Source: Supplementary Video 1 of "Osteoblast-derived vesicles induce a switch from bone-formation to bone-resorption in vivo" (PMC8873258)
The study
The authors use high-resolution intravital multiphoton microscopy of mouse skull bone, with cell culture and knockout mice, to examine extracellular vesicles around bone-forming mature osteoblasts and their part in bone remodeling.

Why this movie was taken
It is part of the basic in vivo description of cells and vesicles in untreated bone. Anaesthetised Col2.3-ECFP reporter mice express ECFP in mature osteoblasts but not in immature ones. Left panel: original recording; cyan is ECFP (mature osteoblasts and small vesicles, 1 µm or less across, called SOVs), blue is second harmonic generation from bone. Right panel: schematic made from the tracked data, with mature osteoblasts as cyan surfaces and SOVs as yellow balls. Images are maximum-intensity projections of five slices 2 µm apart, taken every 5 min; the printed clock reads 0 min in the first frame and 120 min in the last. Scale bar 5 µm; playback 1800×.

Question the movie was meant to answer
How do small ECFP-positive vesicles behave over time in relation to mature osteoblasts in living bone?

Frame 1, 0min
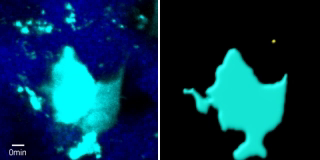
Mature osteoblasts are secretory cells on the bone surface: they lay down type I collagen and help mineralise it, and they are known to exchange signals with osteoclasts and osteocytes, partly through extracellular vesicles. In these mice the Col2.3 promoter drives ECFP in mature osteoblasts, so a vesicle containing ECFP probably carries cytoplasm from that lineage. Second harmonic signal comes from ordered fibrillar collagen, so it maps the matrix the cells are building on. The recording asks whether small vesicles stay near their likely parent cells, move away, or move toward them.

At the start, a large mature osteoblast, roughly 30 µm long, lies against collagen matrix, with a tapered end and thin extensions. The dimmer flank may be a thinner part of the same cell or an overlapping neighbour expressing less ECFP; the schematic merges these with adjoining fragments into one surface. ECFP-positive puncta and clusters are already scattered over the matrix, separate from the cell body, although some could be cell processes cut by the shallow optical stack. The schematic marks just one SOV, about 14 µm from the osteoblast. A single time point cannot show where it came from or whether it is moving.

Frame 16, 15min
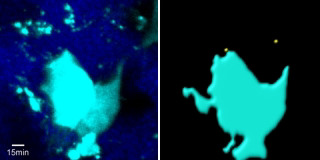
The mature osteoblast is remodelling its edge, and a small vesicle has been left beside it. Its tapered tip draws back by about 1–2 µm, mostly after 5 min, while the adjacent shoulder swells outward and the dim flank's pointed extension becomes more distinct. Such slow reshaping probably reflects actin-driven protrusion and contraction, with adhesions to matrix turning over.

The tracking marks a second SOV at the tip at 5 min, when the recording shows only cell there. By 10 min the tip has receded and a distinct, fairly bright ECFP-positive punctum sits within about 1 µm of where the tip had ended. By 15 min it lies nearer the shoulder. This fits pinching off as the tip withdrew, or a fragment left by retraction, but a vesicle arriving from another focal depth is possible; 5-min sampling cannot decide.

The first SOV moves less than 1 µm, and the larger clusters hold position, perhaps tethered to matrix. Beyond that SOV, a dim ECFP-positive sheet spreads in from the edge of the field, probably another osteoblast extending.

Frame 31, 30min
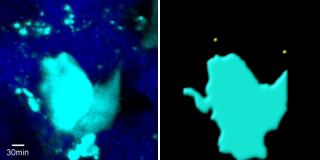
The two small vesicles are now travelling, in different directions. The one beside the osteoblast's tip leaves the surface and ends about 6 µm away, moving 2–3 µm per 5 min; its ECFP punctum can be followed throughout but weakens as it goes. The first SOV, almost still before, moves a similar distance toward the flank's pointed extension as a clear punctum. Their different headings, and the clusters' fixed positions relative to one another, argue against tissue drift. Free diffusion in fluid would probably carry them farther, so crowded matrix, contact with thin processes or transport by unlabelled cells may shape their paths.

The osteoblast meanwhile pushes its shoulder out by roughly 3 µm as the tip blunts. ECFP dims behind this edge, probably because the cell thins as it spreads or shifts in depth. The side fragments barely move; their detachment and rejoining in the schematic is probably segmentation.

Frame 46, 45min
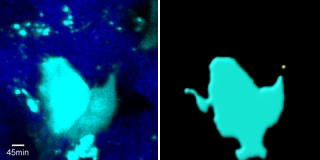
The first small vesicle now meets the dim osteoblast's extension, while the second turns partly back and fades. The first SOV covers about 6 µm toward the flank's pointed extension. Its ECFP punctum reaches the faint outer end of that extension by 40 min and lies against its side, closer to the cell, at 45 min. The schematic still leaves a gap of about 4 µm because it draws only the brighter base, which itself shortens by 1–2 µm. Movement along the process after meeting it hints at attachment and guided transport, but overlap at different depths would look the same.

The second SOV moves about 2–2.5 µm back toward the cell by 35 min, then runs beside it at about 5 µm. Its track ends at 45 min, yet a dimmer punctum remains within about 1.5 µm of its last place, so fading or loss of focus explains this better than uptake.

Meanwhile the osteoblast's tip retracts into a broad, blunt edge, and ECFP partly refills the area behind it, as if cytoplasm were redistributing. A rounded brighter zone in the dim flank sharpens, favouring an overlapping neighbour with its own thicker cell body, possibly around its nucleus. The vesicle clusters keep their places relative to one another.

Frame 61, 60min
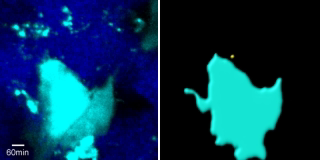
The first vesicle can no longer be told apart from the dim osteoblast's extension, while another SOV appears at the brighter cell's shoulder. By 50 min the first has moved about 2 µm farther and no separate punctum remains at its tracked position, which lies on the base of that process; its track ends at 55 min. Attachment or uptake fits this course, but dimming over the process would look alike. A faint strand staying beyond the shortened tip is probably the process's own thin end.

The new SOV is marked on the shoulder at 55 min, more than 20 µm from the first one's last position. That is too far for its earlier speed, so this is probably a different vesicle. By 60 min a distinct punctum stands out from the shoulder, still touching the cell. The gap of about 2 µm drawn by the schematic opens through both the vesicle's outward step of about 1 µm and a similar retraction of the edge. Shedding or a retraction remnant is plausible.

The dim neighbour's rounded bright zone fades, consistent with a shift in depth or thickness. The clusters hold their places.

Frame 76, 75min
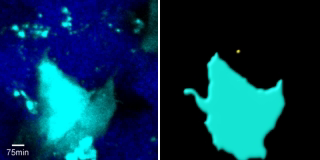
The vesicle at the osteoblast's shoulder separates from the cell, then lingers nearby. Its ECFP punctum stands alone by 65 min, about 3 µm from its last position, widening the gap from roughly 2 to 6 µm before most of the shoulder's retraction. Retraction therefore cannot explain most of this separation. Release from the membrane fits, though the moment of detachment falls between frames. It then moves only 1–2 µm back and out again, suggesting local confinement by matrix or a tether, although this is close to tracking uncertainty.

The osteoblast meanwhile reshapes its whole body. Its blunt shoulder narrows mainly between 65 and 70 min, leaving a tapered tip with a clearer fine extension and a few small ECFP points along the line it has left, perhaps remnants of retracting membrane. The ECFP-rich body extends about 2–3 µm at the opposite end, so contraction at one side may be redistributing cytoplasm, though a depth shift could contribute. The dim flank loses about a quarter of its ECFP signal while its margin bulges by less than 1 µm, and a dark slit opens between the two cells, so the flank is probably thinning or changing depth. The clusters stay fixed, and the schematic's filled-in lower notches partly reflect segmentation.

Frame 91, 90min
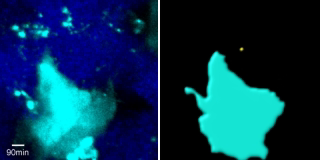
The small vesicle stays near the osteoblast without returning to it: it is nearly stationary until 85 min, then moves about 1.5 µm farther from the tapered tip by 90 min. That pause supports local confinement more than free diffusion, though the last step is close to tracking uncertainty. Its ECFP signal roughly halves by 90 min, while fixed puncta nearby change little, so it is probably losing content or slipping out of focus.

The mature osteoblasts keep reshaping. The brighter cell's far lower edge spreads about 4 µm outward, while ECFP dims along parts of its upper body and a thin veil broadens around the tip. Cytoplasm is probably redistributing as the cell spreads, although tilt or depth could alter brightness similarly. Its side facing the flank also fills the dark slit between them, tightening their apparent overlap. The dim osteoblast sheet at the edge of the field begins to draw back.

The flank's pointed extension thins to a spike by 85 min; its loss from the schematic at 90 min is partly thresholding, since faint ECFP remains there. A punctum within this flank's outline keeps its place while the cell changes around it, so it may be a vesicle held on matrix above or below the cell as readily as an internal compartment; nothing shows it is the earlier SOV taken up. The vesicle clusters stay fixed.

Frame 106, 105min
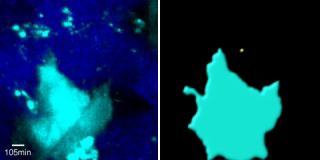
The tracked vesicle now stays parked while the osteoblasts beside it keep reshaping. It shifts only about 0.5 µm in 15 min, whereas earlier SOVs covered 2–3 µm in 5 min, and it remains visible as a dim but distinct ECFP punctum. A pause this long strengthens the case for local confinement, perhaps by binding to matrix or an unlabelled process. Proximity to the osteoblast, about 7–8 µm, is evidently not enough to bring it back.

The dim flank draws its outer margin in by 1–2 µm, mainly after 95 min, and the notch between its spike and the brighter cell reopens, reversing the earlier tightening. The spike's return to the schematic at 95 min supports thresholding as the reason it vanished. The flank's ECFP becomes more even and a clearer seam separates it from the brighter cell, favouring two overlapping osteoblasts. The punctum within the flank's outline dims somewhat but stays in place as the margin retracts, which favours something held independently of that cell's edge.

The brighter cell's tip blunts beneath its faint veil, consistent with modest cytoplasmic redistribution. The dim sheet at the edge of the field continues to withdraw or sink out of focus. The vesicle clusters remain fixed.

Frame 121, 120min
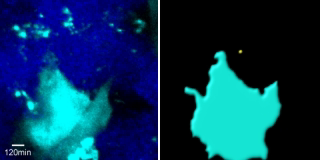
The tracked vesicle remains parked to the end, shifting less than 1 µm over 15 min, while the brighter osteoblast redistributes its contents beside it. The vesicle's ECFP punctum is still detectable but has fallen to about a third of its level at 65 min, so leakage, bleaching or a shift in depth is weakening it. ECFP dims across the cell's upper shoulder mainly after 110 min, yet a faint outline persists, so the region has probably thinned or tilted in depth rather than fully retracted. Brightness is retained along the side facing the flank and rises slightly at the opposite lower end, consistent with cytoplasm moving that way. The notch between the two osteoblasts deepens by 120 min as the flank narrows into a clearer spike, supporting separate, independently moving cells. The punctum held within the flank's outline is no longer found in its place after 110 min. The schematic's side cleft at 115 min closes again and is probably segmentation.

Over two hours, the few tracked SOVs therefore show mixed behaviour: separation from an osteoblast's edge, departure, approach to apparent contact with another, and prolonged pausing, while large clusters stay fixed. This fits local exchange between osteoblasts, but neither the moment of release nor uptake was directly resolved.

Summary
Mature osteoblasts build bone matrix and are known to signal through extracellular vesicles. Here a bright Col2.3-ECFP osteoblast lies against collagen, partly overlapping a dimmer cell, probably another osteoblast. One SOV is tracked at 0 min. A second is marked at the bright cell's tip at 5 min and is a distinct punctum by 10 min, as the tip recedes. It ends about 6 µm from the cell at 30 min, moves partly back, and its track stops at 45 min with a dimmer punctum still nearby. The first, nearly still until 15 min, moves toward the dim cell's extension, meets its faint outer end by 40 min, and is indistinguishable from it at 50 min. A third appears at the bright cell's shoulder at 55 min, stands clear by 65 min, and stays nearly parked from 90 to 120 min while its ECFP weakens.

The bright osteoblast meanwhile blunts and re-tapers its tip. Its ECFP-rich body extends its lower edge by roughly 10 µm over two hours, while its upper shoulder dims, probably through thinning or tilt. A third ECFP-positive sheet enters the edge of the field, then withdraws or loses focus after about 75 min. Large ECFP-positive clusters stay within about 1 µm of one another's starting arrangement; the whole field drifts by up to 2.6 µm.

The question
The movie answers partly. Small ECFP-positive vesicles move independently of osteoblasts and show mixed behaviour: appearance at the cell edge (5–10 and 55–60 min), departure (15–30 and 60–65 min), approach with apparent contact (15–50 min) and pausing (90–120 min). The punctum that each track follows is visible in the recording once clear of the cell, and fixed clusters argue against drift. This fits vesicles being released by osteoblasts, travelling locally and perhaps being captured by another. In this study's cultured osteoblasts, a bud is left behind as a cell withdraws, and other cells reach vesicles lying still. In the bone, neither detachment nor uptake is resolved: these steps fall between 5-min frames, and the flattened 8 µm depth range allows mere overlap. The second track's end looks like fading, not uptake. Three tracks cannot establish frequency or directional preference.

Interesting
Two of the three vesicles appear where the bright osteoblast's edge is pulling back. In other migrating cells, vesicles called migrasomes form on retraction fibres (PMC11473597), so they could be migrasome-like remnants or ordinary shed buds. The timing is clear, the mechanism is not. Faster imaging with a tetraspanin or membrane reporter would separate these.

Large ECFP-positive clusters hardly move while SOVs travel micrometres. They could be matrix-bound vesicles, dead-cell fragments or processes of deeper cells. Immobility is clear; identity is unknown. Deeper stacks with membrane, annexin V and mineral labels would separate these.

The centre of the bright osteoblast's ECFP-rich body shifts by roughly 8 µm in two hours. That is close to the 4.8 µm/h reported for late osteoblast-lineage cells in early culture (PMC6759523), and mature osteoblasts are known to move slowly in vivo (PMC5775424). I am fairly confident that it reshapes, less so that it migrates, because depth changes could contribute. Volumetric imaging with a nuclear marker, with and without actin or myosin inhibition, would test this.

The third SOV moves away, then parks several micrometres from the osteoblast. It may bind matrix or be held by an unlabelled cell. The pause is well supported, its cause is not. Faster imaging with macrophage or osteoclast reporters, or blocking integrin-mediated matrix binding, could distinguish these.

